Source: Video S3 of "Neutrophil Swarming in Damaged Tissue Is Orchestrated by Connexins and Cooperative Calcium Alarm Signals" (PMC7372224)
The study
The authors wound living, anaesthetised zebrafish larvae about 3 days old, film neutrophils gathering at the damage, and test which signals act in and between these cells.

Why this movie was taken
It relates neutrophil calcium to cell death. Larvae are Tg(lyz:GCamp6F): neutrophils express the calcium sensor GCamp6F (white/grey, brighter when calcium rises). Propidium iodide (PI, red) in the bath stains nucleic acids of cells with impaired membranes; it gets in only through superficial wounds. Title cards separate the clips. The first part, a two-photon laser wound, highlights one neutrophil and PI-positive necrotic cells (maximum projections, 30 s per frame, scale bar 25 µm). The second part is a series of four cropped clips from different larvae, about 46-59 µm across; only the second and third have PI. White arrows mark cells chosen by the authors. Printed time is in minutes; each clip appears to have its own clock (unsure).

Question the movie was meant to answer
How do calcium signal and movement of neutrophils relate to PI-stained tissue, and what becomes of individual neutrophils in the cluster over time?

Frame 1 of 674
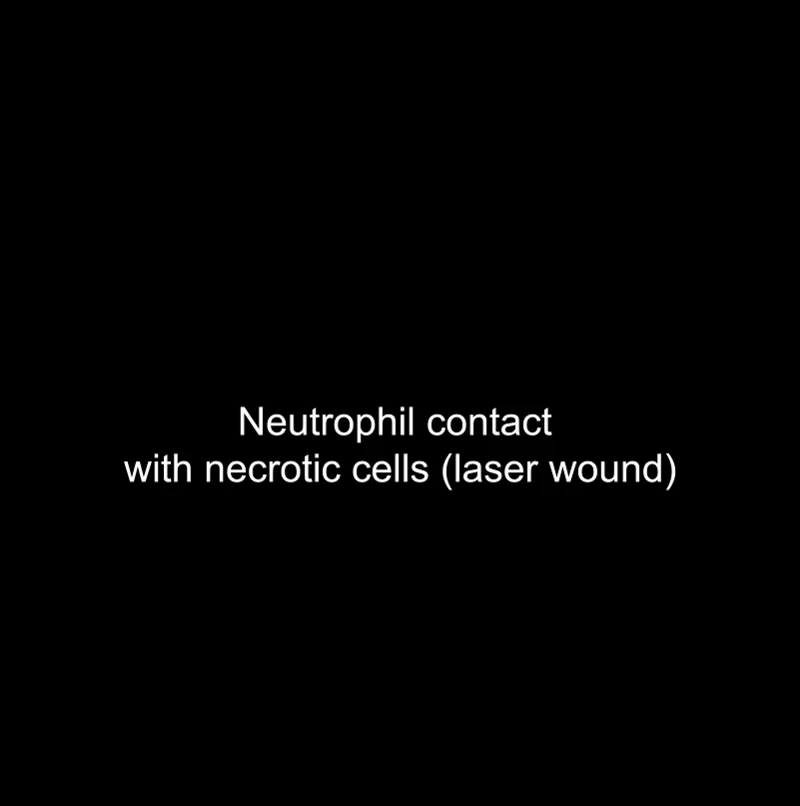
The system is a wound in a living zebrafish larva, where neutrophils, fast-crawling innate immune cells, meet tissue killed by a two-photon laser. Cells with ruptured membranes spill ATP and other contents that, in other work, act as danger signals. Neutrophils sense such cues through surface receptors, polarise their actin and crawl toward the source. The first arrivals can release attractants such as leukotriene B4 that draw in more cells, a relay called swarming. Calcium links these steps: ATP-gated channels or store release can raise it in the cytosol, and in neutrophils elsewhere it promotes leukotriene synthesis.

GCamp6F reports that calcium in the neutrophils alone, though a brighter cell may also simply be rounder or thicker in projection. PI marks nucleic acids in cells whose membranes have failed, so it maps the necrotic targets and could later reveal a neutrophil that has itself lost integrity. The experiment asks whether calcium rises when a neutrophil touches dead cells, whether it then stops moving, and whether it survives in the cluster.

Only the title card, announcing neutrophil contact with necrotic cells at a laser wound, is shown so far, so the state of the tissue, the neutrophils and their calcium is not yet known.

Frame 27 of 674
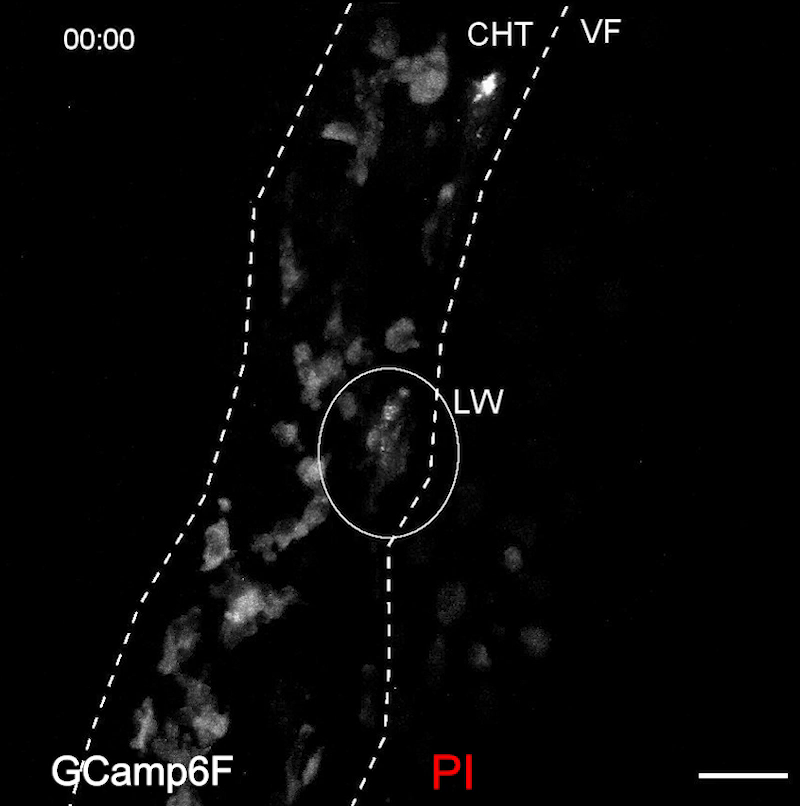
The laser wound lies at the ventral edge of the caudal haematopoietic tissue (CHT), bordering the ventral fin. In zebrafish larvae this tissue houses many neutrophils, so responders start within tens of micrometres of the damage and need not be recruited through the blood. Neutrophils are spread along the CHT, several already bordering the marked zone of roughly 40 by 50 µm. Rounded and elongated, lobed shapes coexist, but one time point cannot show who is migrating.

Most neutrophils have modest GCamp6F signal, suggesting no shared calcium rise at the wound yet. The brightest cell sits far from it along the CHT, so high calcium here does not require contact with the wound. Patchy, granular signal inside the zone could be neutrophils caught by the laser, their fragments, or autofluorescent damage.

No PI-stained nuclei are evident. Dying cells may still exclude the dye, or it may not yet have reached them, so its absence does not prove the tissue is intact.

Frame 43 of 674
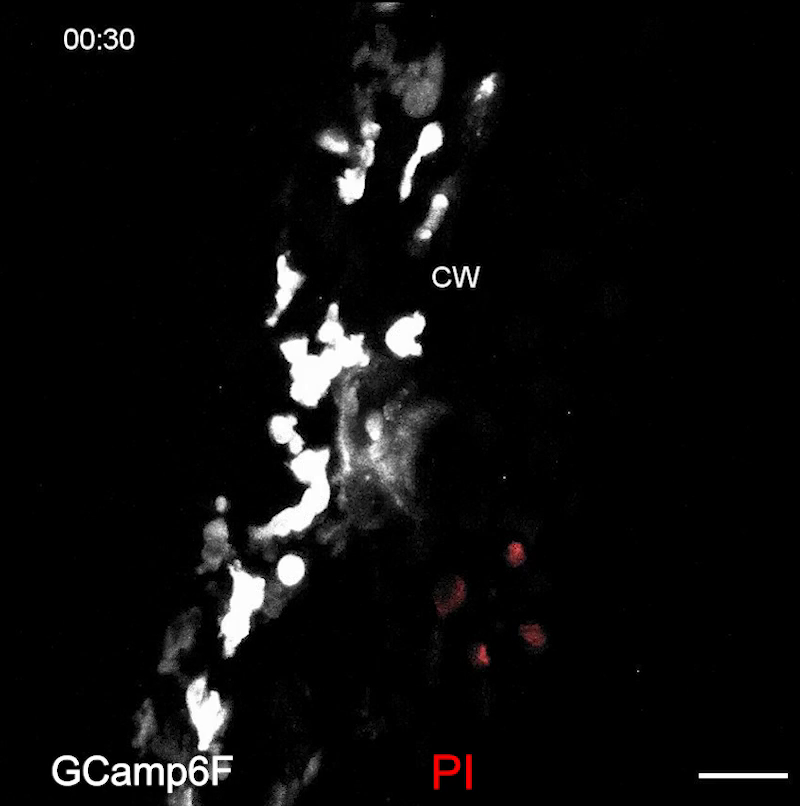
A damage signal has reached neutrophils along the CHT within one 30 s interval, and many have answered with a steep GCamp6F rise, probably the calcium wave that "CW" labels. Responders extend roughly 80 µm from the wound's centre along the CHT on one side and 100 µm on the other. Several keep nearly the same position and outline, so rounding or crawling cannot explain the rise, nor can contact with dead cells. ATP or another small molecule from lysed cells, diffusing or relayed, would be fast enough, though one interval cannot show how the wave spread. The response is selective: some cells stay dim, even among bright neighbours.

Inside the wound, diffuse, fibrous signal probably reflects burned tissue or sensor from ruptured cells.

The PI-positive nuclei lie in the ventral fin, outside the wound. Dim objects occupied these positions at 00:00, so my earlier note probably missed them; they may predate the laser damage and are unlikely to be the wave's source.

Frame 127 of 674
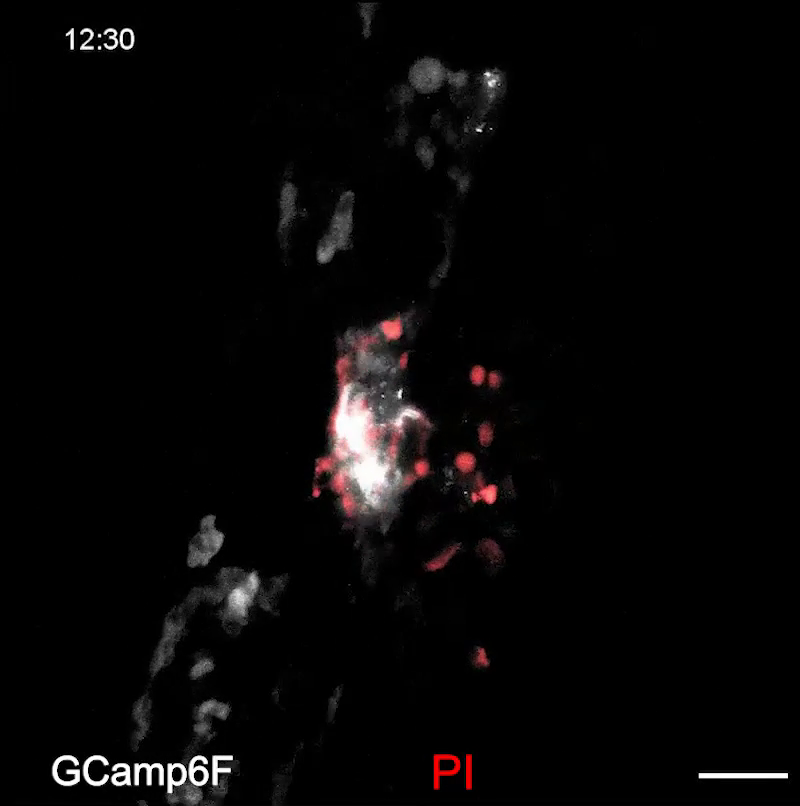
The calcium alarm gives way to local, contact-associated responses. A few neutrophils that were dim at 00:30, one about 75 µm from the wound's centre, light up only by 01:30, while others are already fading; by 02:30 most CHT neutrophils are dim again. PI now labels the wound, as membranes fail or dye finally reaches already damaged cells.

The highlighted neutrophil is not the first to respond there. Another, at the wound's upper border, is saturated from 02:30 and stretches down the PI-stained zone by 05:30, still saturated at 06:30. The highlighted cell has a slightly brighter front at 04:30, touches PI-positive material at 05:00 without a general rise, brightens at 05:30, dims at 06:00, then saturates at 06:30 while curving around some of it. Neighbours a few micrometres away stay dim, arguing against another shared wave. Contact, or very concentrated local ATP, probably opens calcium channels; the dip shows that contact need not hold calcium high continuously.

By 12:30 bright neutrophil signal fills the wound core and the adjacent CHT is nearly empty, consistent with clustering. Distant neutrophils remain dim. Sustained calcium could promote leukotriene release, but overlapping cells also add brightness, and the highlighted cell can no longer be singled out.

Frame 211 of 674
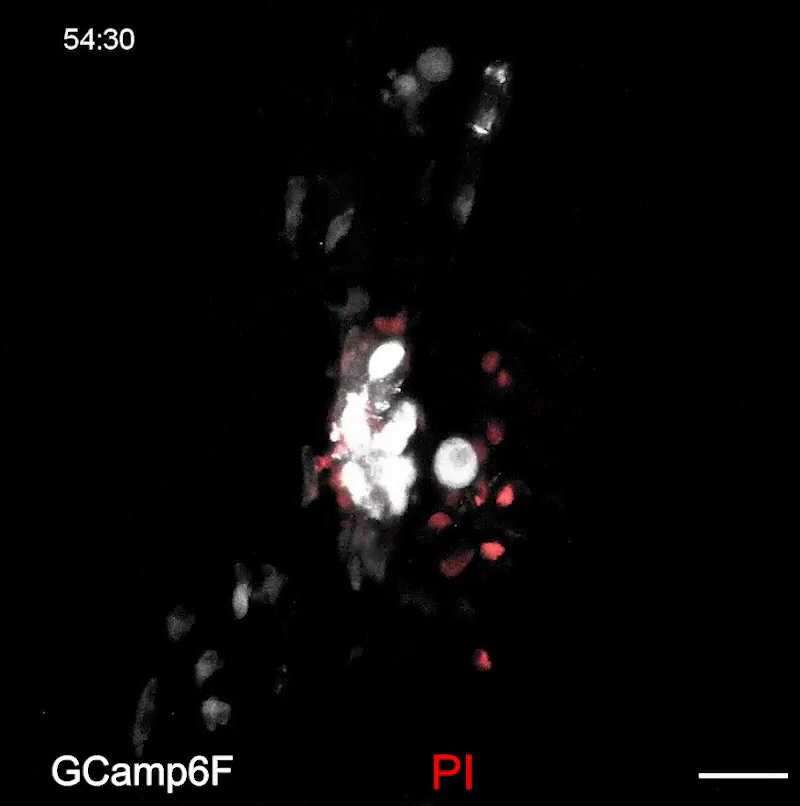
The cluster keeps a high-calcium state long after the early wave, and neutrophils leave one edge of it in succession to swell or die. GCamp6F stays saturated in the core from 12:30 to 54:30, fitting repeated or lasting calcium entry, though saturation hides pulses. Dim neutrophils stream from the CHT to its margin at about 30:30-35:30, so recruitment does not require high calcium.

A saturated cell reaches toward the fin at 27:30-30:30 and has disappeared by 31:30. A dim rounded body of about 7 µm lies there at 35:30; by 36:30 a compact PI-positive nucleus has replaced it, probably a lysed neutrophil. A second cell presses on that nucleus by 40:30, extends past it and fades by 43:30. Moderate signal returns there at 46:30, and by 47:30 a second PI-positive nucleus marks the place.

A saturated sphere beside it widens from about 11.5 µm at 47:30 to 13 µm at 50:30, then is dark by 51:30. A dim body a few micrometres away refills with signal from 52:30 and measures about 14 µm at 54:30. Either one closed cell lost and regained calcium, or two swelled in turn. Failed volume control is likely; alternatively, neutrophils in other zebrafish swarms expel chromatin-bearing cytoplasmic balloons (PMC8298094), so a sphere need not be a whole cell.

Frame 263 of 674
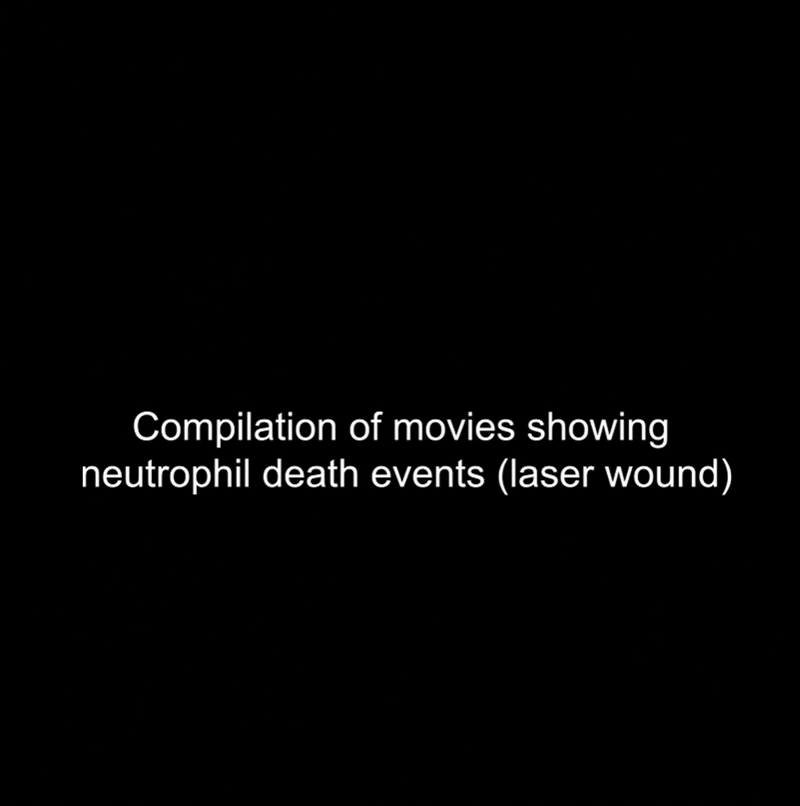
The swollen neutrophil lyses. The sphere present at 54:30 is gone by 55:30, and a compact PI-positive spot of about 4-5 µm lies within its former outline. Its stain then strengthens about twofold by 63:30, as expected when dye loads a newly exposed nucleus and not for an old corpse merely uncovered. Sudden loss of the cytosolic sensor with dye entry fits membrane rupture after failed volume control. The compact stain shows no spread chromatin, which weakens the NET-like option, although dilute DNA could be too faint to see.

From 63:30 a neutrophil, or part of one, reaches from the cluster, touches this remnant by about 68:30 and moves off by 78:30. Its calcium fluctuates from minute to minute: saturated at 72:30, dim at 73:30 and 75:30, bright again at 76:30. The dead cell may have become a new target, and again contact need not keep calcium high. Another bright process extends and retracts, so some high-calcium neutrophils remain motile.

A further PI-positive nucleus emerges at the cluster's edge, faint at about 60:30 and strong by 68:30, without a visible sphere. It may be a neutrophil that died unseen in the saturated core, or another cell type.

The new title, announcing neutrophil deaths, supports this reading.

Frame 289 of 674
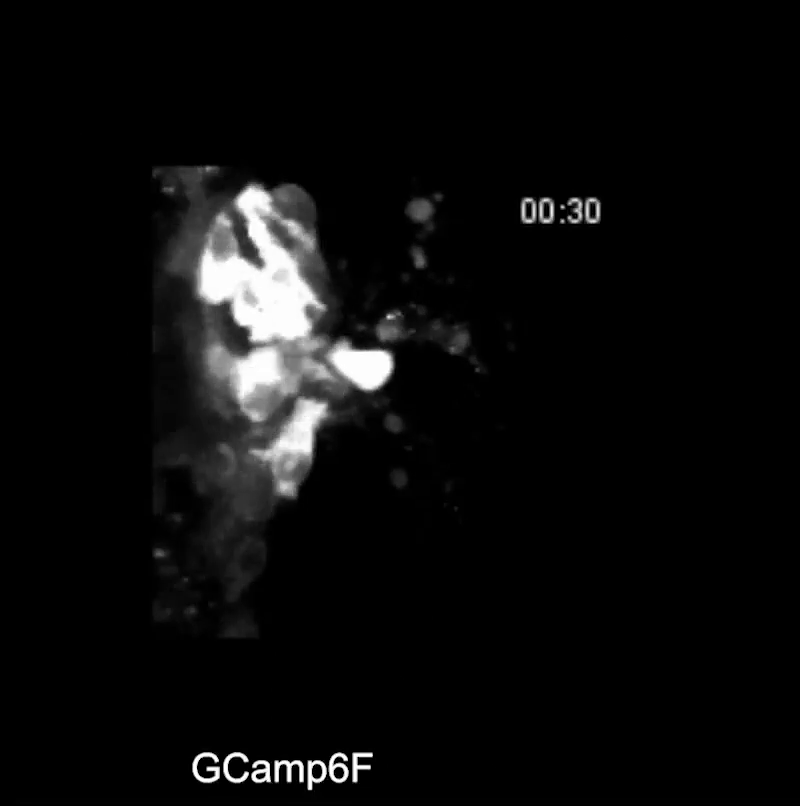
In a different larva, neutrophils are already packed into a cluster with uneven calcium, so this clip's 00:30 is probably not time since wounding. Several neighbours saturate GCamp6F while others touching them stay intermediate or dim, as at the first wound: membership of a cluster alone does not set a cell's calcium. Dimmer ovals inside some bright cells may be nuclei, from which the sensor is probably largely excluded, or low-calcium cells overlapping them.

One compact, smooth-edged, saturated neutrophil protrudes beyond the cluster, resembling the bulb that preceded lysis in the first larva. It could equally be a living cell pushing forward or contracting. A dim, rounded cell bulging from the cluster's far end could be swollen with diluted sensor, or simply resting at low calcium. Small, faint round bodies beyond the cluster may be cell fragments or autofluorescent tissue.

Without PI here, death must be inferred from swelling followed by abrupt sensor loss; neither can be judged from this single time point.

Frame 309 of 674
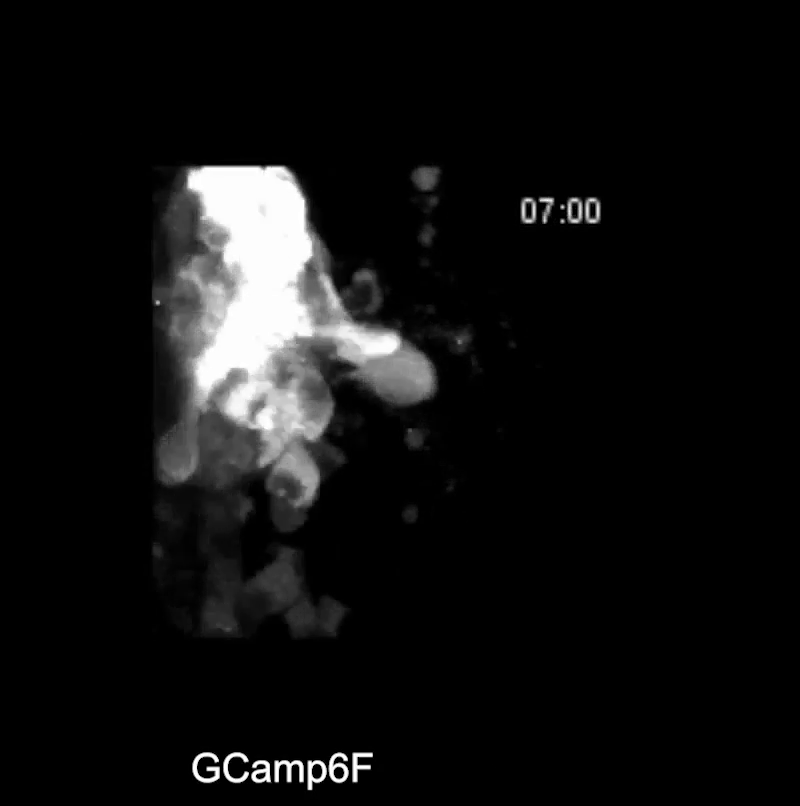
The marked neutrophil at the cluster's edge appears to be entering the swelling phase seen in the first larva, but it has not lysed. It saturates GCamp6F at 00:30 and 02:30, spreading from a compact wedge into a fan. By 04:30 it is larger and clearly dimmer, and by 07:00 it has a smooth, rounded bulb with even signal. Water entry after calcium overload would enlarge the cell and dilute its sensor, though falling calcium in a flattening cell could also dim it. Retained sensor argues against membrane rupture so far.

Calcium stays dynamic in the rest of the cluster. Its core remains saturated, while cells on one flank dim by 04:30-05:00 and several bright profiles occupy that flank at 07:00, through renewed calcium entry or arrival of other cells. A bright neutrophil or process also lies against the swelling cell at 07:00, perhaps drawn by leaking danger signals, although chance crowding is possible.

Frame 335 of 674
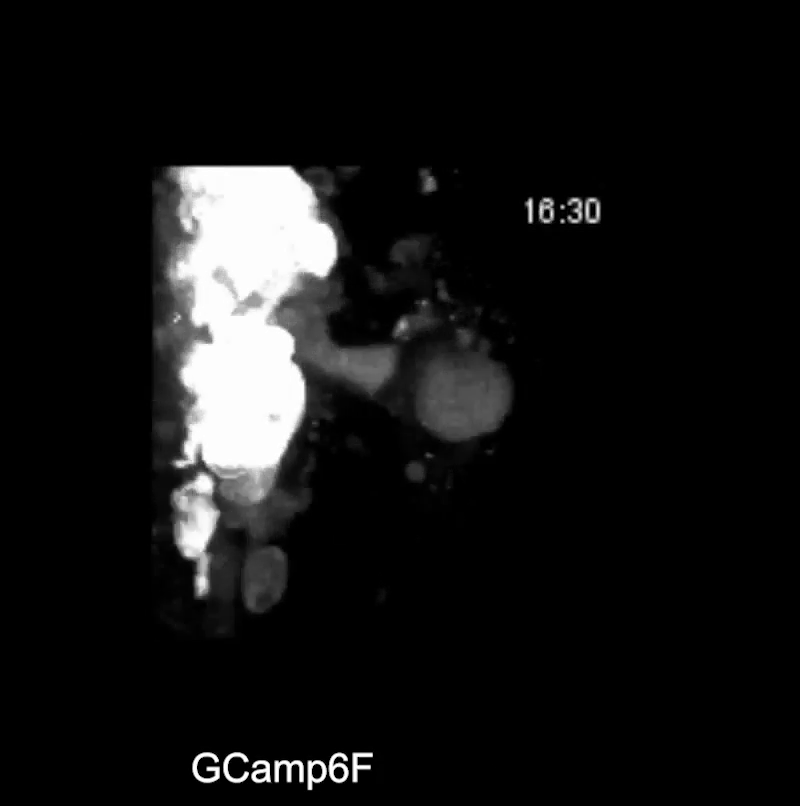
The marked neutrophil now shows clear swelling after a calcium surge. A bright, granular, elongated cell occupies this position at 11:00. By 13:00 its head is smooth and dimmer, with a faint tail to the cluster, and by 14:30-16:30 it is a detached sphere of very roughly 12 µm. Calcium overload probably disrupted its cortex and ion balance, letting water in and diluting the sensor; falling calcium or slow leakage could add to the dimming. Even signal at 16:30 means it has not fully lysed.

My earlier call of swelling by 07:00 was premature: the cell there is angular at 09:00, and the bright cell at 11:00 may be its neighbour, so identity across that step is uncertain.

A second neutrophil reaches the sphere at 14:30, brighter at its front, then is dim and blunt-ended, with a gap between them, at 16:30. It may be probing the dying cell without a sustained calcium rise. The cluster core remains saturated.

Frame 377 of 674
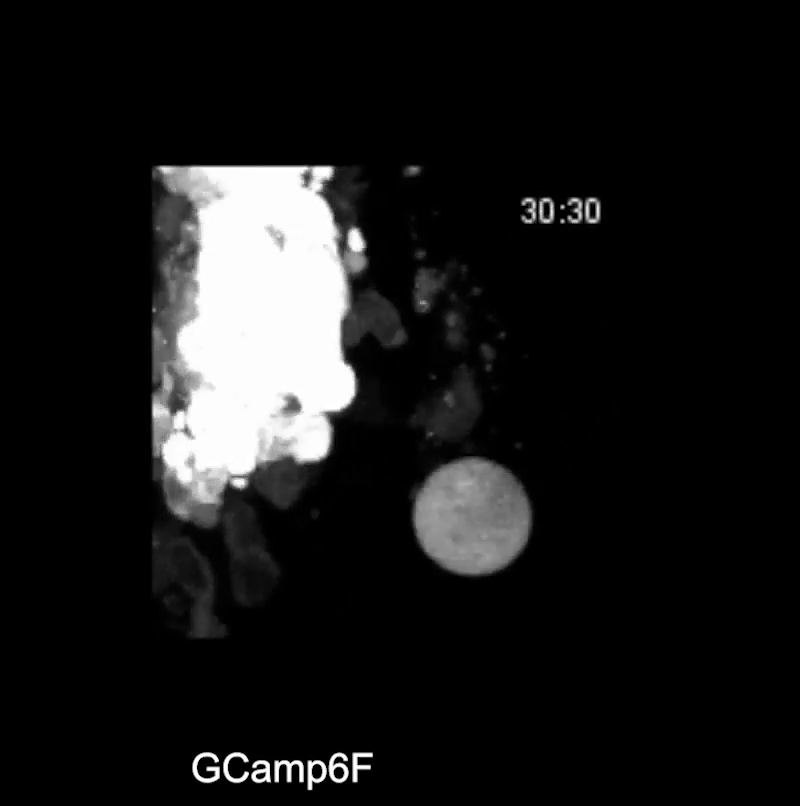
Swelling has become serial: several neutrophils round up at the same exit from the cluster. The neutrophil that I thought was probing the first sphere probably swelled too. The first sphere fades to a barely visible outline by 20:00 while a bright one appears beside it, and at 21:00 two bright spheres overlap, with a dim neck behind them reaching toward the cluster. By 23:30 there are three marked bodies: a small dim one, a brighter sphere and a large, faint sphere farther out. By 25:30 the brighter sphere is gone, perhaps lysed, and a dim, granular body near its former place could be its remnant.

The far sphere shows that dimming is not death. It is bright at 22:30, falls more than tenfold by 25:30-26:30 while its outline persists, and is fully bright again by 27:30 in the same place, at roughly 12-15 µm. It stays bright to 30:30. Calcium has therefore very probably collapsed and returned inside a still-closed membrane, within one minute for the return; dilution or leakage cannot be undone that way, and replacement by another sphere of matching position and size is unlikely. Without PI, rupture of any of these bodies is unproven. Meanwhile the core stays saturated, and dim neutrophils at its margin keep changing shape.

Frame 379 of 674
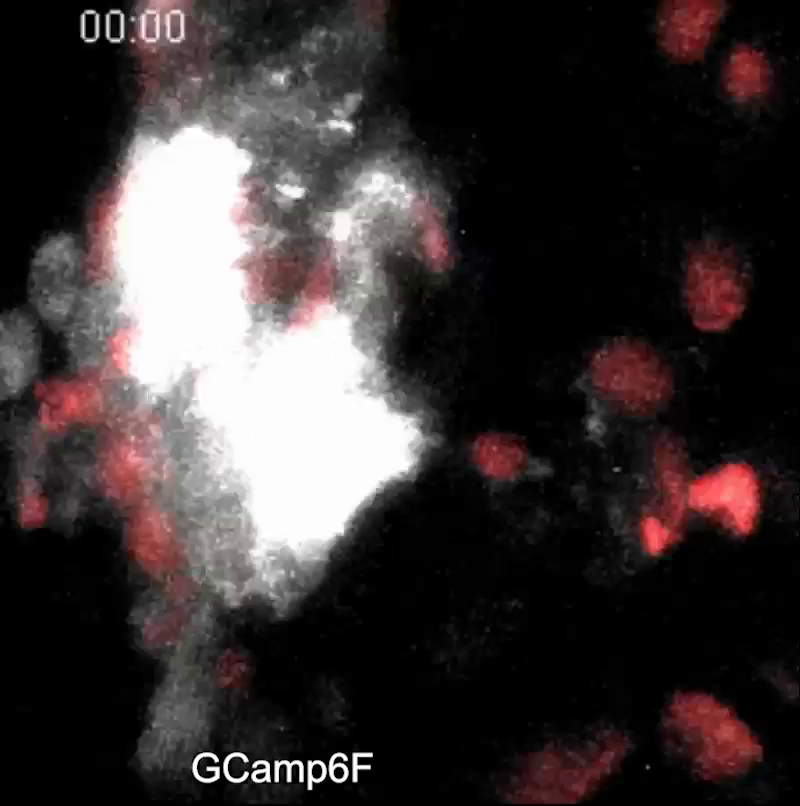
The compilation returns to the first larva: this is a close-up of the same wound cluster, its 00:00 falling at about 36:30 on the first clock, so it adds detail, not an independent example. PI-stained nuclei line one flank of the GCamp6F-saturated mass and occupy a gap beside it, again placing sustained calcium next to necrotic tissue. It is not a strict rule: dimmer neutrophils lie a few micrometres from stained nuclei, and projection cannot prove contact. Individual cells inside the mass cannot be separated.

The small PI-positive nucleus nearest the cluster's tip is new. A dim rounded neutrophil lay there a minute earlier and no stain did, so it is probably a dead neutrophil and not part of the original wound.

Other PI-positive nuclei lie scattered away from the cluster with little or no neutrophil signal around them. The larger, oval, evenly stained ones are probably damaged epithelial or stromal cells, so membrane damage alone does not draw a dense cluster to every dead cell. A few smaller, brighter bodies look condensed; their origin is unknown.

The previous larva's last sphere was still intact at 30:30, leaving its fate open. With PI here, sensor loss can be checked against nuclear staining.

